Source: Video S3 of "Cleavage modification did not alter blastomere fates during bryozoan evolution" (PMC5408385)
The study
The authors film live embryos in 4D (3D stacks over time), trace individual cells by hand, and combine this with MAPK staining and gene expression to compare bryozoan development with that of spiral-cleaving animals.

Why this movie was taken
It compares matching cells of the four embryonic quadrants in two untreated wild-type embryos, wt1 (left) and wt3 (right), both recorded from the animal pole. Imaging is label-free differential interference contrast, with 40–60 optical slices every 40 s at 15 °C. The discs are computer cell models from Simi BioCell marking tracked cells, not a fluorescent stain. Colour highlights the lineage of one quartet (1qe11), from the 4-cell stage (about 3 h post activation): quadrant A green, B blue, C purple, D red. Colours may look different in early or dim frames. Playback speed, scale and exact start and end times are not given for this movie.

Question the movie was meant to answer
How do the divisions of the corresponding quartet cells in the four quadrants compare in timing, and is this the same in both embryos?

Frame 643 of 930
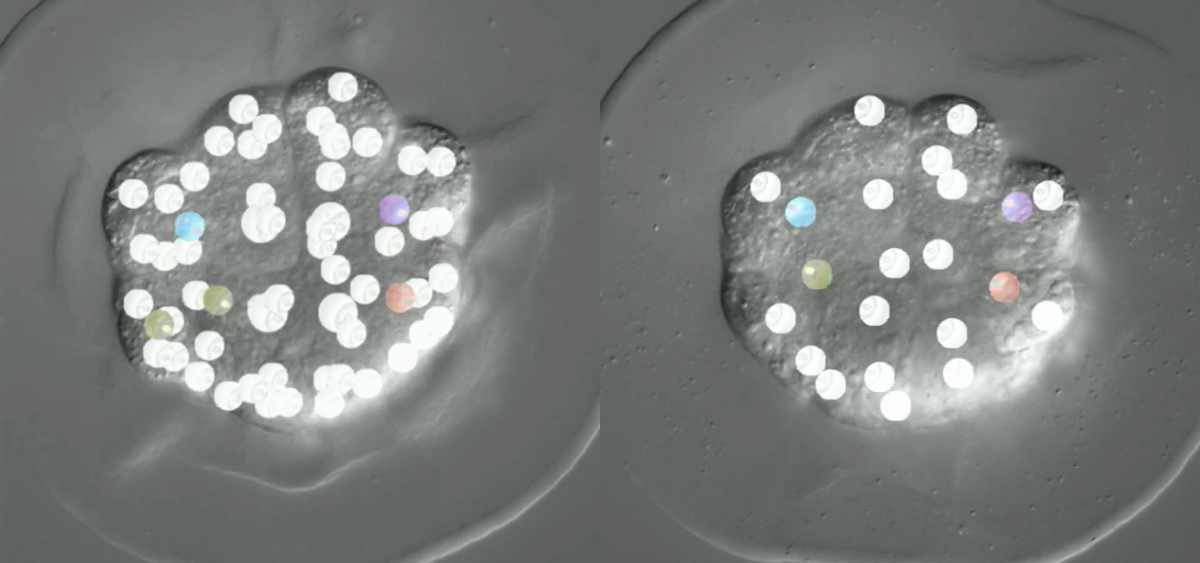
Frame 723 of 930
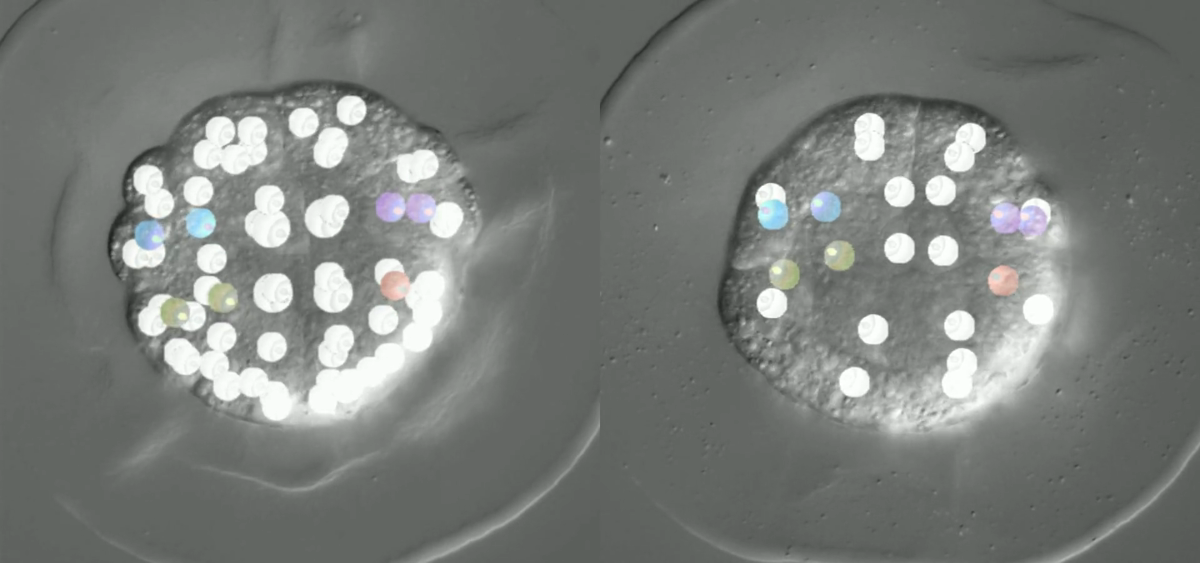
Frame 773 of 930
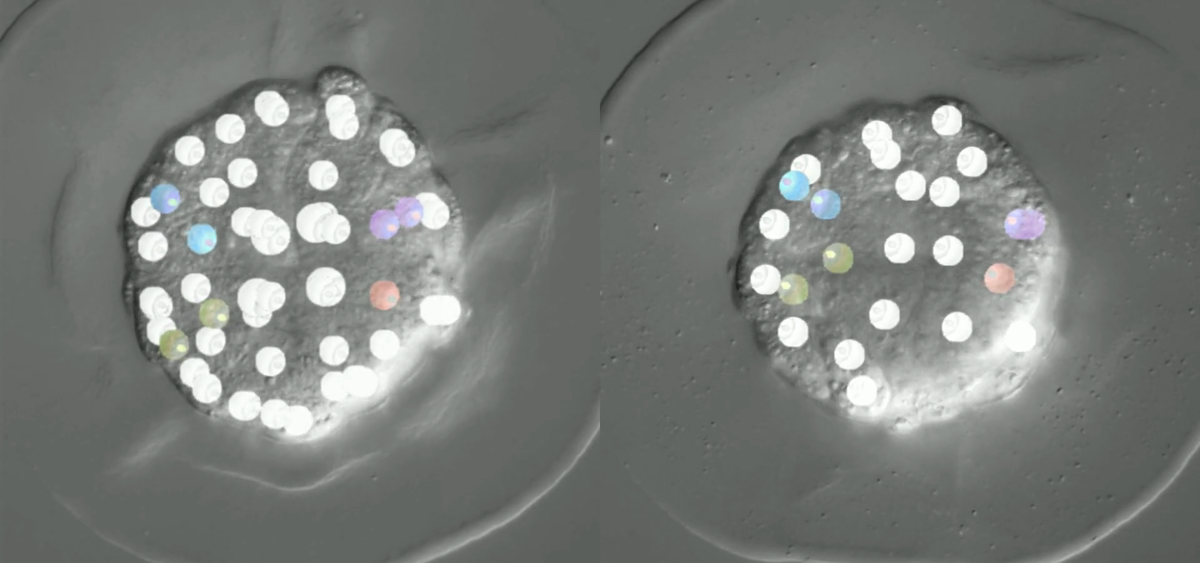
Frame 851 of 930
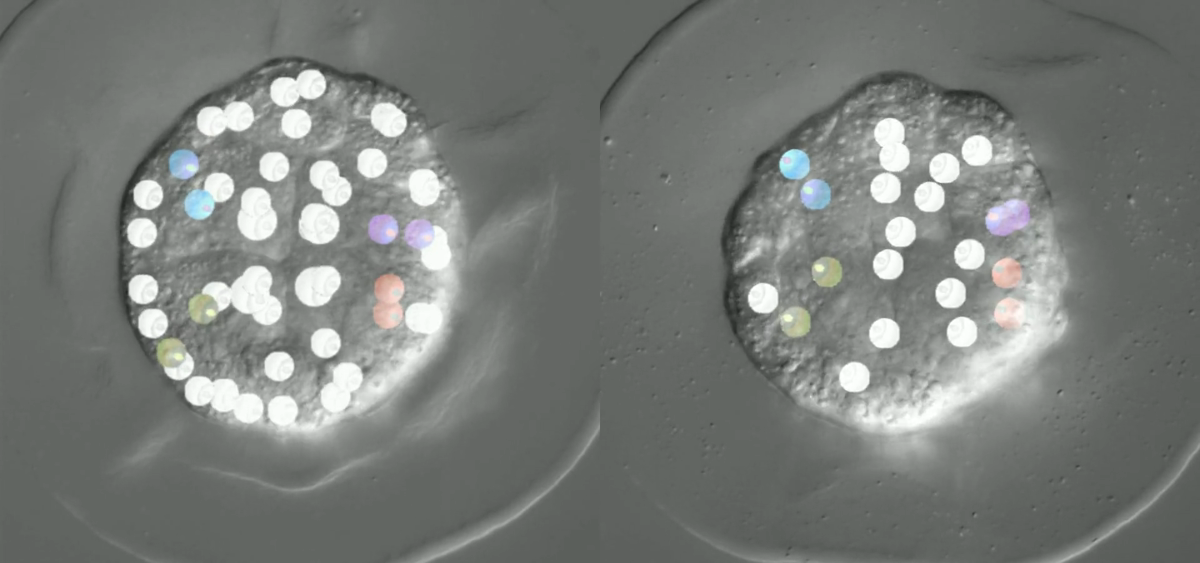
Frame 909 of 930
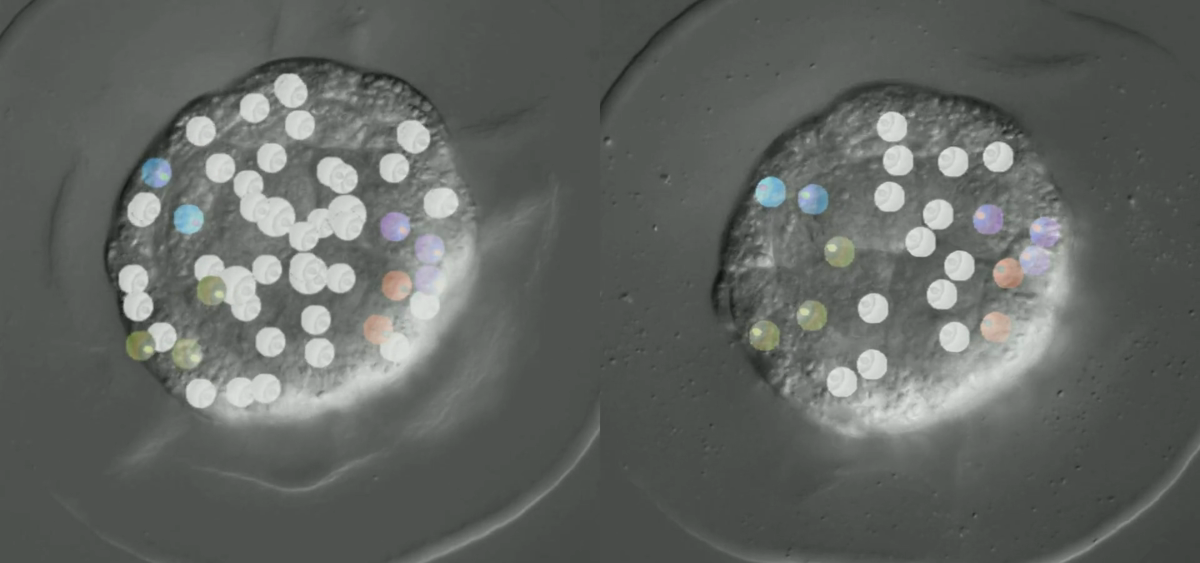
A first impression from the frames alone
Swinging of the daughter pair is shared by A, B and D, and B's pair swings back in both embryos. The summary treats the swing of D's pair as possibly D's own polarity, but the whole movie suggests otherwise. Seen: B's daughters start almost radial (663-741). Their axis then turns steeply toward the AB/CD seam direction by about 820-851, roughly 70 degrees from radial in wt1 and 60 degrees in wt3. It then turns back, to roughly 45 degrees in wt1 by 917-921 and almost fully radial in wt3 by 898-909. A's pair turns in the mirror sense to roughly 50-60 degrees by 846-872 in both embryos. Only C's pair stays near radial in wt1. Inference: a tissue-scale push, perhaps from marginal cells dividing and re-spreading, bends these pairs and then relaxes. A return in both embryos is hard to explain by a fixed spindle polarity.

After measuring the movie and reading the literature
Sister cells pivot after division in bryozoan embryos
In two of two bryozoan embryos, seen in flat projection, one front sister-cell pair pivots by 70–85 degrees about an hour after its birth, then turns slightly back in one embryo and most of the way back in the other.

The deciding test, axis angles in 3D, could not be run because coordinates were not available; all angles are projections. The tilt test was run for B only. There is no independent repeat beyond the two embryos.

The first reader saw B's daughter pair swing and swing back in both embryos, with A and D also turning. I tracked the coloured discs and measured the pairs. B's outward swing is present in 2 of 2 embryos: from about 190 degrees to 105 in wt1 and to 118 in wt3, against 1-1.5 degrees of noise. The return is strong in 1 of 2: wt3 recovers to 175, wt1 only to about 130. A turns the opposite way by 55-60 degrees in 2 of 2.

Several details need correcting. The pairs start along the image horizontal, not the radius. Against the true radius, B in wt1 passes from +24 to -38 degrees and ends near -30, hardly a return; wt3 goes +44, -20, +28. Video S4 shows no fuller return in wt1 before one daughter appears to divide at about 931. A's late reversal is confounded by its next division, and C cannot serve as a control in either embryo. D turns from birth, whereas B turns fastest about an hour after birth, so treating all three as one event is unproven.

A general linear motion fitted to other tracked cells predicts 3-4 degrees of B's outward change where about 70-85 were seen, and fails for the wt3 return. The inner B daughter stays nearly still while the outer slides along the margin. That argues for local movement. Separation shrinks somewhat, so depth change may contribute.

The cause is untested. Marginal cells round up and divide beside the pairs, and the paper says the neighbouring 1qe12 cells divide meridionally at about this stage. In wt3 the neighbour's division lies close to B's swing, slightly after its fastest turn; in wt1 it seems to come at least 20 minutes earlier. Figure S3 shows opposite A/B order between embryos, yet B turns fastest at 747-749 in both. These timings count against a simple push, and an embryo-scale push is not supported.

The source paper reports timing and birth orientation, not this pivot. Sister pairs pivoting after division are known in chick cartilage, and skews during division in C. elegans. What remains new is a modest description in two embryos, best tested on the authors' deposited 3D lineages, including wt4.

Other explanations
1. Whole-embryo rotation or tilt. Against, for B: affine prediction misses the outward swing by 73-83 deg and the wt3 return by 64 deg. Untested for A and D. About 5% for the swing; about 15-20% for the small wt1 return (prediction misses by 23 deg).
2. Depth change of one sister, seen in projection. For: B separation falls (wt1 52 to 45 px; wt3 52 to 37 px). Against: the outer disc moves 50-80 px laterally and separation never collapses. Probably contributes; as sole cause about 12%. Needs the 3D coordinates, which I did not have.
3. Tracing error or swapped labels. Against: both B hues follow smoothly in both embryos, and S4 rings lie near the wt1 discs, though S4 is the same lineage converted, so not independent. About 5%.
4. Fixed spindle polarity. Against for A/B, whose swing comes long after division; not excluded for D, which turns at once.
5. Embryo-wide stretch. wt1 strain of 1.23 by 0.88 predicts a 3 deg turn of B, not 85. Under 5%.

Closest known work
Nearest: PMC5634781 (opened, passages): chick growth-plate sisters pivot around each other after division, with N-cadherin and planar polarity. Same: pivot after division. Differs: tissue, mechanism unknown here, no reversal in the passages read.
PMC5408385 (opened): same embryos; division timing and birth orientation only.
PMC7394549 (opened, passages): C. elegans cells skew during cytokinesis by chiral flows; here A/B turn about an hour after birth.
PMC2676505 (opened, passages): Ilyanassa sister nuclei shifted, quadrant by quadrant, from the cleavage rule; maps of nuclei, no reversal in the passages read.
Four searches found no other bryozoan lineage with this. Left as new: description of this pivot in bryozoan B (2 of 2 embryos) with opposite turning of A.

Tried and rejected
Rotation, tilt or stretch as the cause of B's swing (affine fit). C as a non-turning control: discs too close, merged in wt3, redividing. A's late return: confounded by its next division. Following wt1 B in Video S4: by eye the axis is still 46-48 deg from horizontal at 921-929, then the inner daughter appears to divide at about 931, so no full return is seen. The rule that each pair turns when its own 1qe12 neighbour divides: timing disagrees in wt1.

